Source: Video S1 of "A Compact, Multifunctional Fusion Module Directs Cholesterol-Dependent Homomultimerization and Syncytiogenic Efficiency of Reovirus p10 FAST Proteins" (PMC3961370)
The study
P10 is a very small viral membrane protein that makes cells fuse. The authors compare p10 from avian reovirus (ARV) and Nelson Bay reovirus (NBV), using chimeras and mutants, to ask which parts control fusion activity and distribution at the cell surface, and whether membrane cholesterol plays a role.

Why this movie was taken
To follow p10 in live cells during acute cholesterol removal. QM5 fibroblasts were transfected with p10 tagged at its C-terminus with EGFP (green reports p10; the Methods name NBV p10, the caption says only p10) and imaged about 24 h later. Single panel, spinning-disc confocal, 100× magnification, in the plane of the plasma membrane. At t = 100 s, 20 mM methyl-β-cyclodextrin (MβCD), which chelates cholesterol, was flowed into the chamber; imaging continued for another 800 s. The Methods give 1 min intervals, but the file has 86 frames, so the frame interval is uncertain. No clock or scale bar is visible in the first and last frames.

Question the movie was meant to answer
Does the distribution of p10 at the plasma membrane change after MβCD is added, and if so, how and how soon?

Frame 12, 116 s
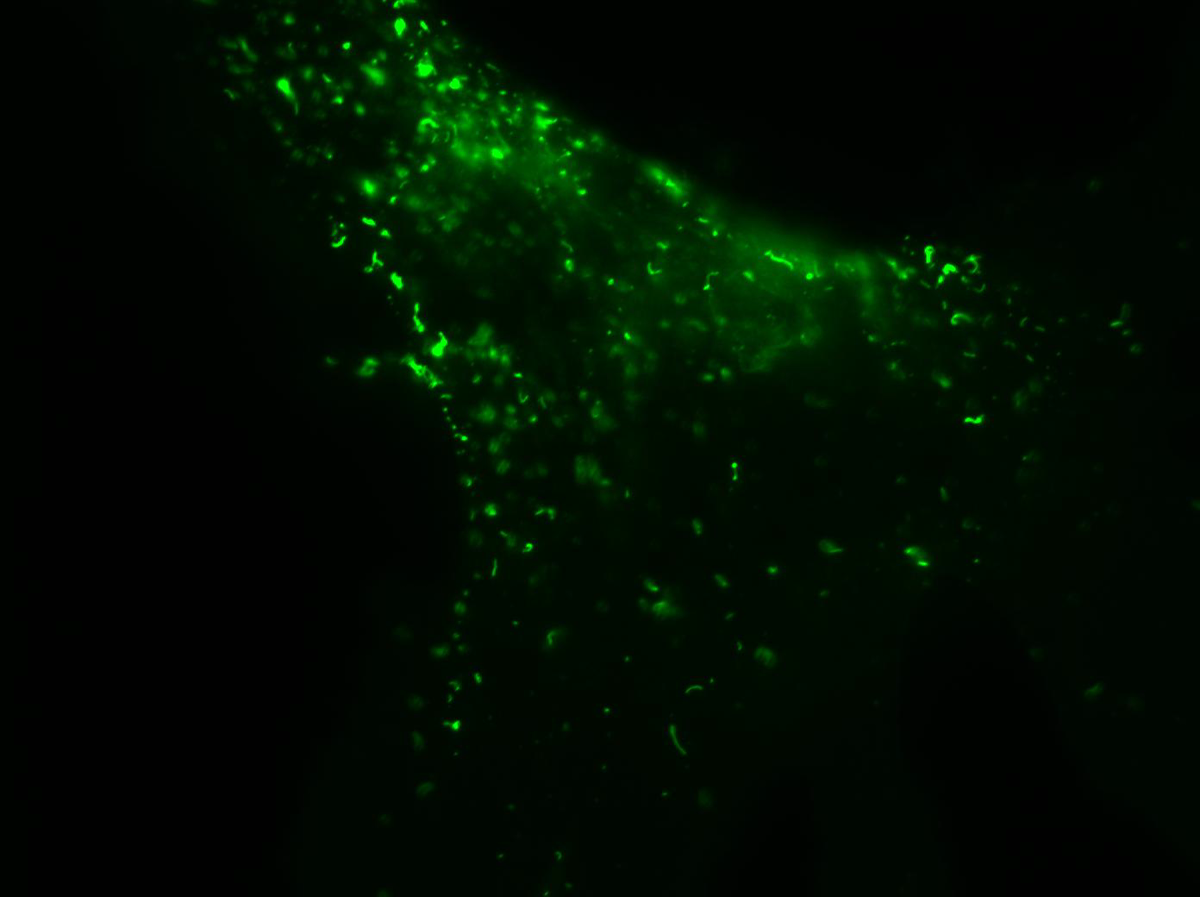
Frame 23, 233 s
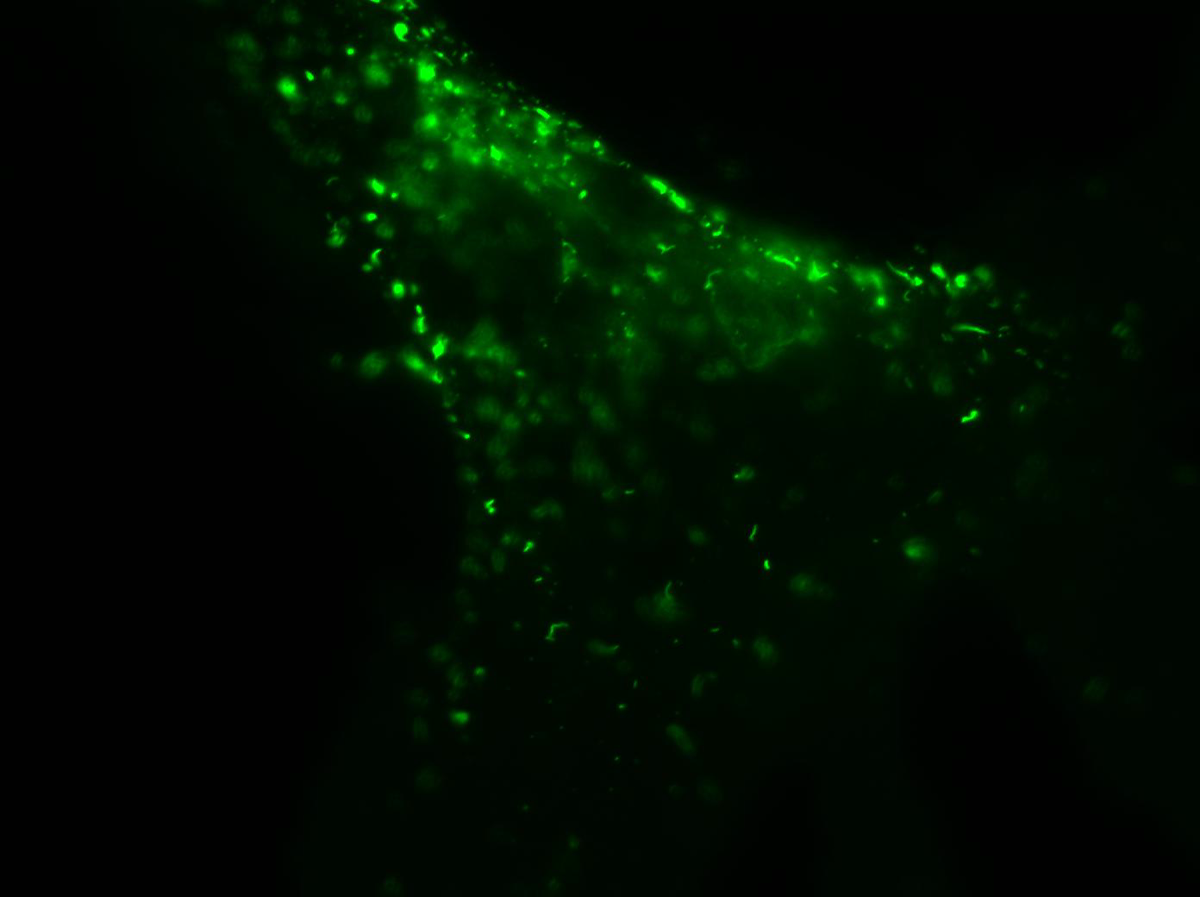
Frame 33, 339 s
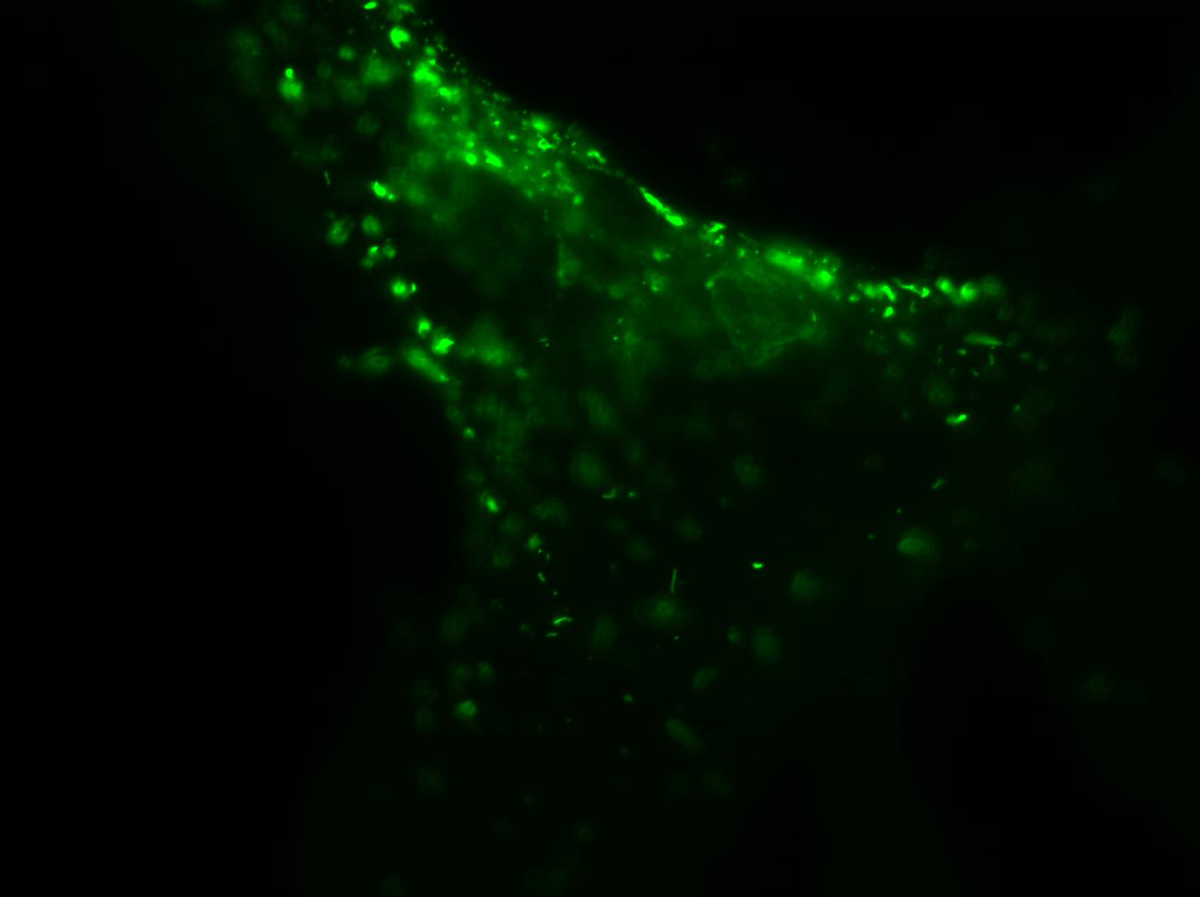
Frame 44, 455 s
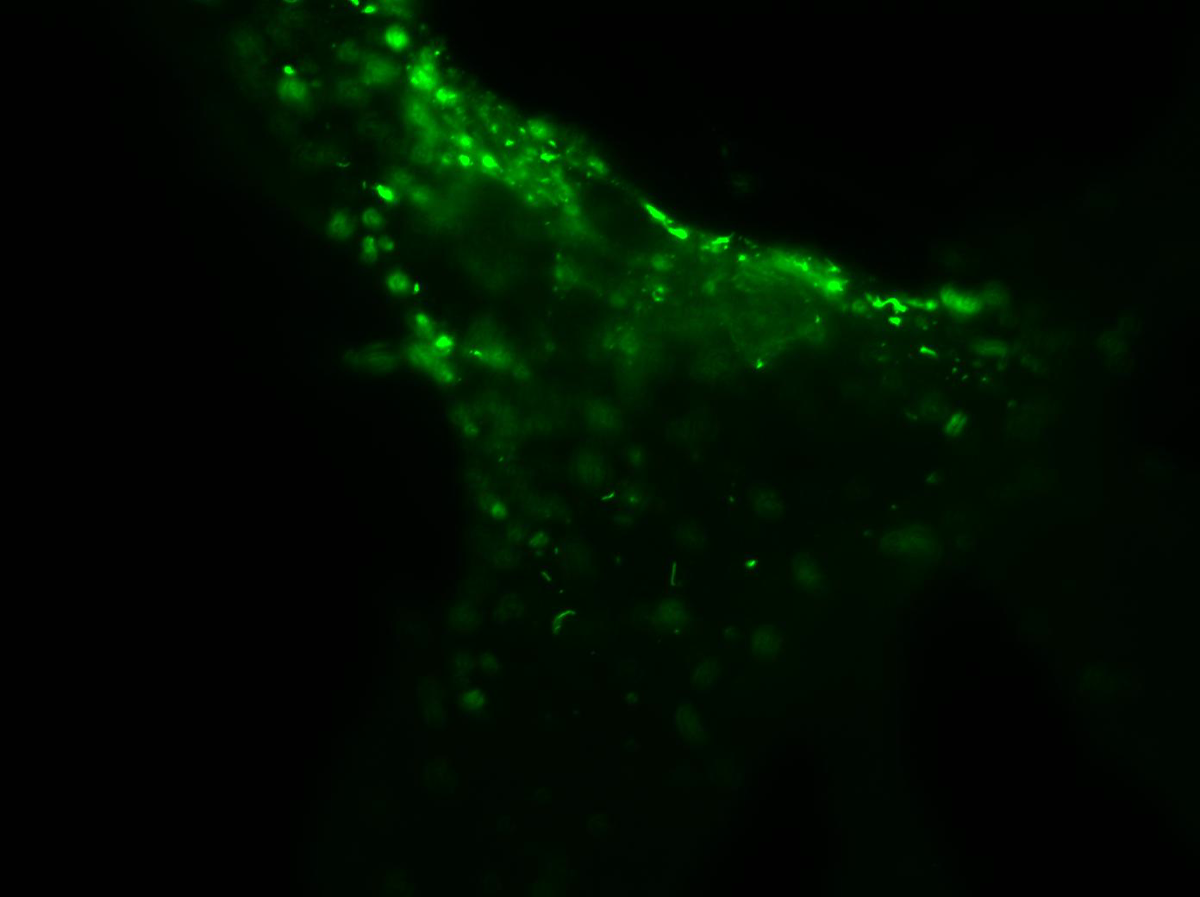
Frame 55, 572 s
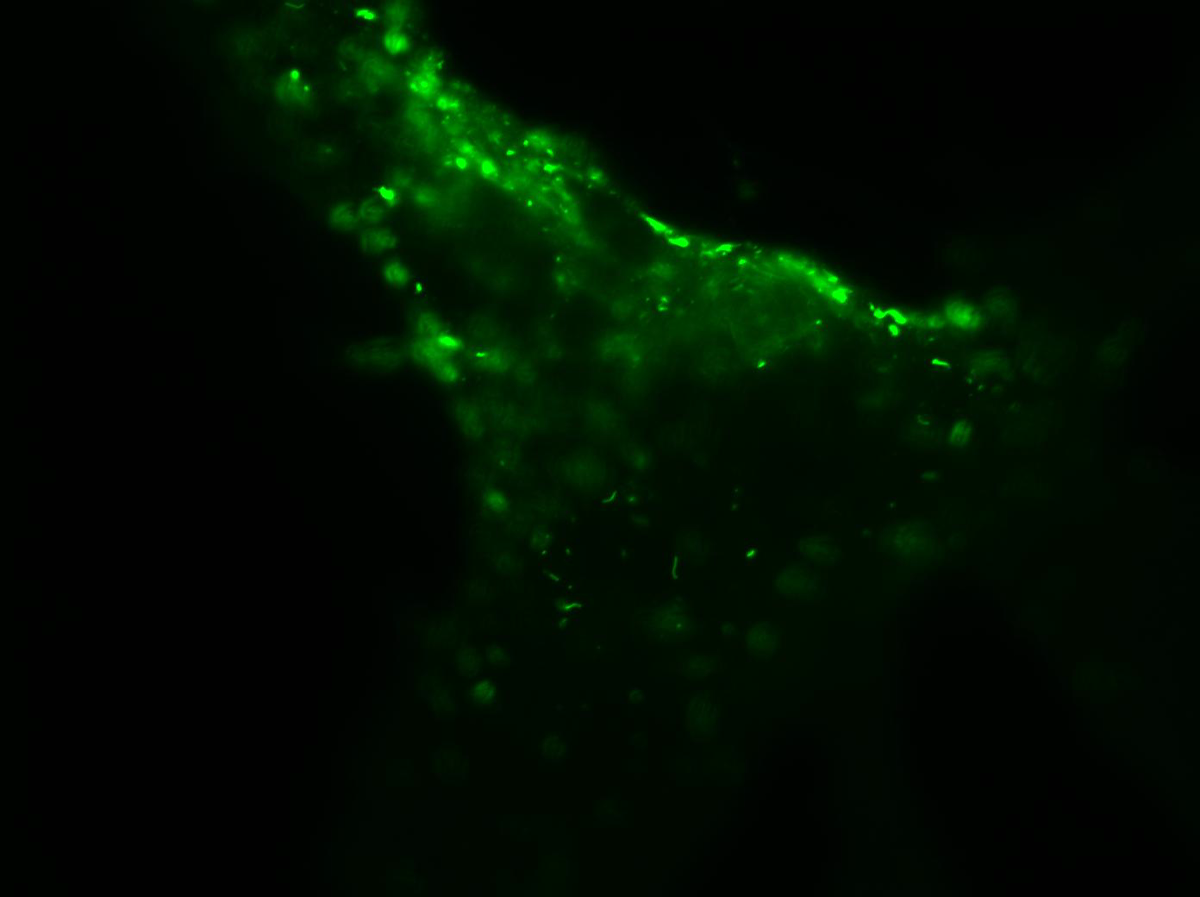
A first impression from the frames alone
Sharp rods and defocused p10 bodies lie side by side, suggesting two p10 layers that separate. After the fluid step, and more clearly after 220 s, many puncta swell into dim discs while small rods right beside them are crisp, and some of those sharp structures are newly visible. Below the far margin, one long-lived bright rod swells into a broad, striped body between about 402 and 455 s. Over roughly the same time a neighbouring rod becomes and stays sharp to the end. One uniform focus shift of a single flat sheet should not do opposite things to close neighbours. Inference: p10 may sit on both dorsal and ventral membrane, or on surface plus submembrane tubules, and the layers move apart as the cell rounds. Local loss and gain of p10 could then be read separately for each layer.

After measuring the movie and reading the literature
Many fading p10 spots are out of focus
In the one cell filmed, after a cholesterol-removing drug many viral-protein spots swell into dim discs while neighbours stay or become sharp; bodies at several depths and a focus change explain most of this, and most discs that could be measured kept their light, so they look defocused, not dissolved.

What could not be tested comes first: there is one cell, no z-stack, no membrane marker and no flow-only control. Which membrane each body is on, and what moved, are therefore open.

The observation holds. On the flat area frame 44 has 29 sharp and 40 blurred spots, 18 of the 40 within 40 px of a sharp one, whereas frame 1 has 251 sharp and 3 blurred. Blurring or tilting frame 1 by computer leaves no sharp spot, so one in-focus sheet cannot explain it. Of the three named rods, two widen while their neighbour narrows from 3.9 to 1.4 px.

The interpretation is half supported. Bodies at more than one depth are needed, but this depth mixture was already there: 10 of 14 blurred-to-sharp tracks were blurred by frame 7, and 7 of those 10 became sharp at frame 9 or later. A common focus shift across these depths, beginning around frames 8-10, cuts the error for 64 flat-area tracks from 182 to 62.

Evidence against my reading must be stated. Two different shifts fit better than one, in locally mixed bodies, when judged against a lenient null (0.30 against 0.09-0.14). That is what separating layers would give. Freeing each body's width and keeping its residual series whole removed the excess locally (0.27 against 0.21-0.29), but this null is weak, and the whole cell still suggests regional differences. After frame 44 the median width changes little. I put true separation at 0.25.

The useful consequence concerns the movie's message. The paper says punctate p10 is rapidly converted to diffuse staining in Video S1. Among 34 isolated bodies that widened, the median kept 1.06 of its light (95% 0.78-1.18); 21 kept at least 0.8, but 8 fell below 0.6. The same measurement returns 0.91-0.96 for simulated defocus, 0.50 for half dispersal and 0.08 for dispersal. Most measured bodies were thus defocused, not dispersed; some may have lost p10. This covers only isolated, trackable bodies and says nothing about nanoscale dispersal.

It does not overturn the paper: fixed, surface-stained cells (Fig 4D, Fig S2B) and FRET loss (Fig 8B) are separate evidence. Nothing on focus or depth was found in the passages and figures read, and the nearest opened outside paper, PMC8281586, concerns cholesterol probes. What remains new is a caution about Video S1. Z-stacks with a membrane dye, with and without drug in the flow, would settle it.

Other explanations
1. Two p10 layers truly moving apart: about 0.25, raised from 0.2. For: the two-shift model above (K2 end values 3.5 and 8.5 px on the flat area); rod B constant at 1.4 while A widens 4.5 to 5.2-5.7 after f54. Against: not required locally under the stricter null; median width change f44-64 is 0.00 for 181 tracks and 0.37 for 38 on the flat area, f44-84 0.00 for 125; no lateral sliding of sharp against blurred neighbours (11.7, 7.6, 7.2 px against 9.9/12.0, 7.6/7.2, 6.4/7.2 within classes); by BIC one shift beats two (-2308 against -761), though that penalty is harsh.
2. Both surfaces, or surface plus submembrane tubules: the location is undecided. Rod shape changes, and one rod at (635,640) f18 that becomes a disc by f28, suit mobile tubules (1 example). No marker.
3. Single bodies moving in z: contributes in places; alone about 0.1. Width changes show no spatial coherence (r about 0).
4. Dispersal of p10 in the membrane: not the main change in the isolated bodies measured, but 8 of 34 fell below 0.6 of their light, compatible with partial loss, tracking error or confocal rejection. Dispersal of other or dim p10, and nanoscale dispersal, untested.
5. Smooth tilt of one membrane: rejected. A regional difference in shift on top of mixed depths is likely.

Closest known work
Nearest, opened in passages and figures: PMC3961370, the source. Same movie, read as punctate to diffuse; what is left as new is that most measured bodies keep their light and lie at mixed depths, a caution about this movie, not new p10 biology.
PMC8281586 (opened in full): live confocal imaging of MbetaCD removing cholesterol, with probes for each leaflet; same treatment, no p10 and no depth split of clusters.
Abstract openings only: PMC5335656 (MbetaCD raises contraction rate in cardiomyocytes), PMC7667042 (MbetaCD and avian reovirus replication), PMC2646142 and PMC4464655 (FAST protein domains).
Focus change during perfusion is established knowledge. Nine word searches cannot prove absence.

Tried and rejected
Repeated frames: none. Bleaching: flat-area mean rises 10.9 to 11.6. Uniform blur or tilt of one sheet. Lateral sliding of layers: not found. Upper-left detail jump at f26: a bright mobile body. Two-shift model: needed under the weak null, not locally under the strict one. Opposite shift signs in the a check far-region fit mean nothing, because width depends on depth squared. Checks printed nothing and were rerun as 17-18 and 37. Limits: saturation of bright rods; tracks favour slow, bright bodies; 34 of the 278 or so widening tracks were isolated enough for flux.

